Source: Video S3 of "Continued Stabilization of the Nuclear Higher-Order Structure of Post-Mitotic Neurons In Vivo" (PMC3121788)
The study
The authors compare how nuclear DNA is attached to the nuclear matrix (NM, the insoluble protein framework of the nucleus) in cerebral cortex neurons from male Wistar rats of four ages: newborn, 7, 80 and 540 days. Rat hepatocytes are used for comparison.

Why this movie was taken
It is the 80-day (adult) neuron example of the DNA halo assay. Isolated nuclei are lysed in detergent and high salt to make nucleoids: naked, supercoiled DNA loops still anchored to the NM. Ethidium bromide (80 µg/ml) both stains the DNA and, by intercalating, puts unwinding force on the loops and the NM. One nucleoid is filmed by epifluorescence; the orange-red signal is ethidium bromide on DNA, and the NM has no separate label. Single panel, 30 frames over about 30 s in real time. No clock or scale bar is printed, and the delay between adding the dye and the first frame is not given.

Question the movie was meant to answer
How do the DNA and the body of an adult neuron nucleoid respond, in size, shape and integrity, during exposure to a high dose of ethidium bromide?

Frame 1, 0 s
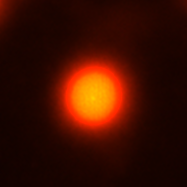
This is what remains of an adult cortical neuron's nucleus after detergent removed its membranes and high salt stripped histones and other soluble proteins. Naked DNA is left as long loops, each anchored at its base to the nuclear matrix. The anchors keep the loops topologically closed, so they retain the negative supercoils once constrained by nucleosomes, and supercoiling keeps them compact. Ethidium slides between base pairs and untwists the helix. In other nucleoids this first relaxes the loops and, as the dose rises, condenses them again (PMC1977490). In rat hepatocyte nucleoids the unwinding DNA rotates and expands as a halo and tears at its anchors, strongly enough to break up a newborn animal's matrix (PMC2806039). The experiment therefore tests whether the loops stay attached and the matrix holds its shape.

Ethidium has already reached the DNA, since the whole nucleoid fluoresces, so this is not an untreated baseline. The nucleoid is a single, nearly round body, with most DNA signal in a broad core and less in a smooth surrounding zone and haze. Looped-out DNA may lie there, but out-of-focus glow contributes, and the borders fall partly where the recording saturates, so none can be taken as the edge of the unlabelled matrix. The smooth, unbroken contour gives no sign of rupture or DNA escaping in strands.

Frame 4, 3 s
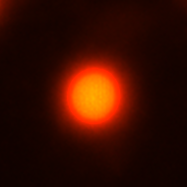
The nucleoid holds together under the ethidium load: its DNA remains one rounded, unbroken mass, with no strands escaping and no bulge where anchors might have given way. Ethidium fluorescence falls by about a tenth, and the small central bright spot fades toward the level around it. Neighbouring DNA at the edge of the field dims at least as much, by about 15%, so photobleaching under continuous excitation is more likely than DNA loss.

The nucleoid's outline also draws in by about 5% on all sides. Rewinding of the loops by excess ethidium could compact them this way, but an edge set by brightness retreats as signal bleaches, and the dimming of the neighbours is enough to account for the whole shift. Contraction is therefore not needed. Excited ethidium can nick DNA, which would free loops to spread, but no outward spread is visible yet.

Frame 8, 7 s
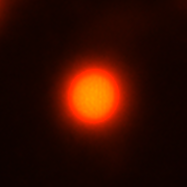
The adult nucleoid goes on bearing the ethidium load without yielding. Its DNA keeps the same slightly oval outline, with no bulge, tear or escaping strand to suggest that a group of anchors or part of the matrix has failed. The dye has probably bound most of these naked loops already. If so, this interval tests whether the anchors can hold a sustained torsion rather than a rising one, although neither dye uptake nor torsion is measured here.

The even loss of ethidium signal continues more slowly, and DNA at the edge of the field fades as well, which again favours photobleaching. The apparent outline draws in by about another 4% on all sides, with no change in proportions, and fading of this size predicts that shift. The haze around the body keeps almost the same width once its dimming is allowed for, so any tightening of overwound loops must be small. Light-induced nicks have not released enough loops to produce a visible outward spread either, although dimming could hide a faint one.

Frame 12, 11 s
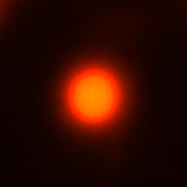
The nucleoid stays mechanically stable: its DNA keeps the same slightly oval, smooth-edged form, with no sudden step, one-sided bulge or escaping strand. Since failure of one group of anchors should deform the body locally, the even outline suggests that torsion is shared among many attachment points and that the matrix carries it without visible collapse. This is an inference, because neither anchors nor matrix is labelled.

Ethidium signal continues its gradual fall in both core and surrounding zone, while the apparent outline retreats another 2–3%, about as before. The two still change together, so bleaching remains the simpler explanation and true tightening of the loops stays unproven.

One caution applies to my earlier idea of a sustained load: light-induced nicks would let individual loops swivel and lose torsion, so some anchors may be under less strain now. No outward spread of DNA shows that this has happened on a large scale.

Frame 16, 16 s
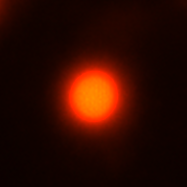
The adult nucleoid keeps its integrity: its DNA remains one smooth, slightly oval body, with no tear, bulge or escaping strand after about 16 s of filming. The matrix and its anchors therefore show no sign of progressive failure, in which the loss of some attachments would overload their neighbours and the loops would spread in a growing breach. My earlier inference that many anchors share the torsion needs a limit, because this blurred DNA signal could hide scattered loops detaching or relaxing.

Ethidium signal in the core falls by about another 5%, and the apparent outline retreats by 2–3%, more slowly than at the start. Dimming slows in step, as photobleaching would when fewer fluorophores remain, and it predicts the position of the outline. Overwound loops nearing their tightest packing could also slow a true contraction, but the surrounding haze has not narrowed since the start, which argues against a contraction of the whole body.

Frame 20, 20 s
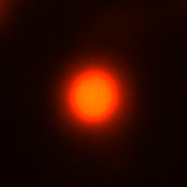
The adult nucleoid does not visibly change its response. Its DNA stays a single smooth, slightly oval body, with no swelling, breach or escaping strand, so the attachments and matrix still show no large-scale failure about 20 s into filming. Ethidium signal dims a little more, and the apparent outline retreats by about 2% in even, small steps, as continued photobleaching would produce. Slight tightening of overwound loops is not excluded, but a sudden collapse of the matrix is not seen.

The core's fine mottle keeps its pattern over these seconds and does not draw inward. DNA held in place would behave this way, but so would a fixed camera pattern, so the mottle should not be taken as evidence of how the loops are arranged. Nicked loops could still be relaxing inside the blurred mass, but too few have spread outward to alter its form.

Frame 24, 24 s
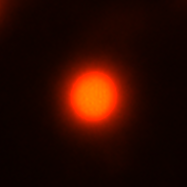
The adult nucleoid still holds without visible failure. Its DNA stays one smooth, slightly oval body 24 s into filming, and no strand, bulge or breach appears. The faint haze around it shows no visible broadening, so there is no sign of loops being released in bulk, either by detaching from the matrix or by relaxing after light-induced nicks. The outer haze fades slightly less than the signal next to the body, which leaves room for a few loops spreading, but defocus or background light could do the same.

Ethidium signal in the core falls by about another 4%, and the apparent outline retreats by about 2% on all sides in small steps. Both remain slower than in the opening seconds, as expected when bleaching leaves fewer fluorophores to lose. Gradual photobleaching remains the simplest explanation. Neither the matrix nor its anchors give way abruptly on this timescale.

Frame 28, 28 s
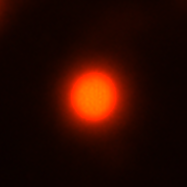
The adult nucleoid is still intact near the end of filming. Its DNA is one smooth, slightly oval body at 28 s, with no swelling, breach or escaping strand, so neither the matrix nor its DNA attachments show large-scale failure under sustained ethidium. Signal in the core dims slightly more and the apparent outline retreats by another 1–2% on all sides, continuing the slowing trend that photobleaching explains most simply. The outermost haze now barely fades while DNA signal close to the body still does. A few loops could be spreading outward, but the difference is too slight to call release.

This stability applies only to the filmed period. Ethidium had probably unwound many loops before the first frame, so an early expansion, contraction or loss of DNA would have been missed. The result fits a robust, many-point anchorage of DNA to the matrix, but this movie alone cannot show whether that strength is acquired with neuronal age; that needs the newborn and older nucleoids under the same dose and illumination.

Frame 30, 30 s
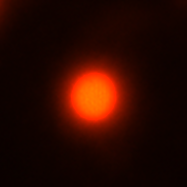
The adult nucleoid does not visibly change in these last two seconds: its DNA stays one smooth, slightly oval body, the outline retreats by no more than about 1%, and no breach or DNA release follows.

Over the whole recording the apparent shrinkage comes to nearly 20% in diameter. If overwound loops had really tightened that much, the surrounding haze should have narrowed and the outline should lie well inside the position set by dimming. Instead the haze is as wide as at the start or slightly wider, and the fading of neighbouring DNA by about 40% predicts the final outline to within about 1%. The retreat is therefore almost all bleaching. A small change in the core's true edge could still be hidden, because the signal there saturates.

The matrix and its anchors show no large-scale failure over about 30 s of filming, although the torsion remaining on the loops is unknown and scattered detachments would not be resolved.

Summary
Detergent and high salt reduce an adult cortical neuron's nucleus to naked DNA loops anchored to the nuclear matrix. In other nucleoids, ethidium first relaxes the supercoiled loops and then, at higher dose, condenses them (PMC1977490); unwinding loops also pull on the matrix as they rotate and expand (PMC2806039). Here the dye had already bound at 0 s, so the early response was probably missed.

From 0 to 30 s the DNA stays one smooth, slightly oval body, with no visible breach, escaping strand or swelling. Its signal dims and its apparent outline retreats by nearly 20% in diameter: about 8–9% by 7 s, 13% by 16 s and 17% by 24 s, fastest at first. Neighbouring DNA dims by about 40%, also fastest at first, and that fading alone predicts the outline to within about 2–3% throughout and 1% at the end. The surrounding haze does not narrow. Photobleaching therefore explains nearly all of the retreat.

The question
Largely answered for the filmed period. The adult nucleoid keeps its integrity and nearly round shape: the frames at 0, 7, 16, 24 and 30 s all show one unbroken body without DNA release. Its true size shows no clear change: a real 5% contraction would have put the final outline clearly inside the position seen, and bulk expansion is not seen. This fits a matrix and anchorage strong enough to avoid gross failure under ethidium. The companion movies give contrast. The newborn hepatocyte nucleoid spreads and fades into a wide cloud, and the 80-day hepatocyte keeps its core while a broad halo grows. The newborn, 7-day and 540-day neurons all keep a compact body, so these single examples give no sign that neuronal stability appears only in adulthood. The movie lacks a pre-dye frame, a matrix label and a known dye delay, and its core is saturated. It cannot show changes before filming or scattered detachment.

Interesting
1. Late in filming the outermost haze almost stops fading while DNA signal close to the body still falls. A few relaxed or nicked loops may be spreading, as a growing haze suggests more strongly in the 540-day neuron, but defocus or background light could contribute. Confidence is moderate for the pattern, low for the cause. Filming from before dye addition, with intermittent illumination, no saturation and a matrix-protein label, would separate them.

2. The slight ovalness, about 6% longer than wide, persists with the same orientation. The matrix may retain an elongation of the original nucleus, although preparation or flattening could cause it. Confidence is high for persistence, low for cause. Imaging the same nuclei in three dimensions before and after extraction would test inheritance; DNase digestion would show whether the matrix holds the shape without loops.

3. No distinct DNA-poor cavity marks a residual nucleolus, although neurons often have prominent nucleoli. Loops above and below may hide it, or extraction may have disrupted it. Confidence is low, because widefield blur could mask a cavity. Confocal imaging with a nucleolar protein label would help; RNase treatment would test whether ethidium-stained RNA fills in the contrast.

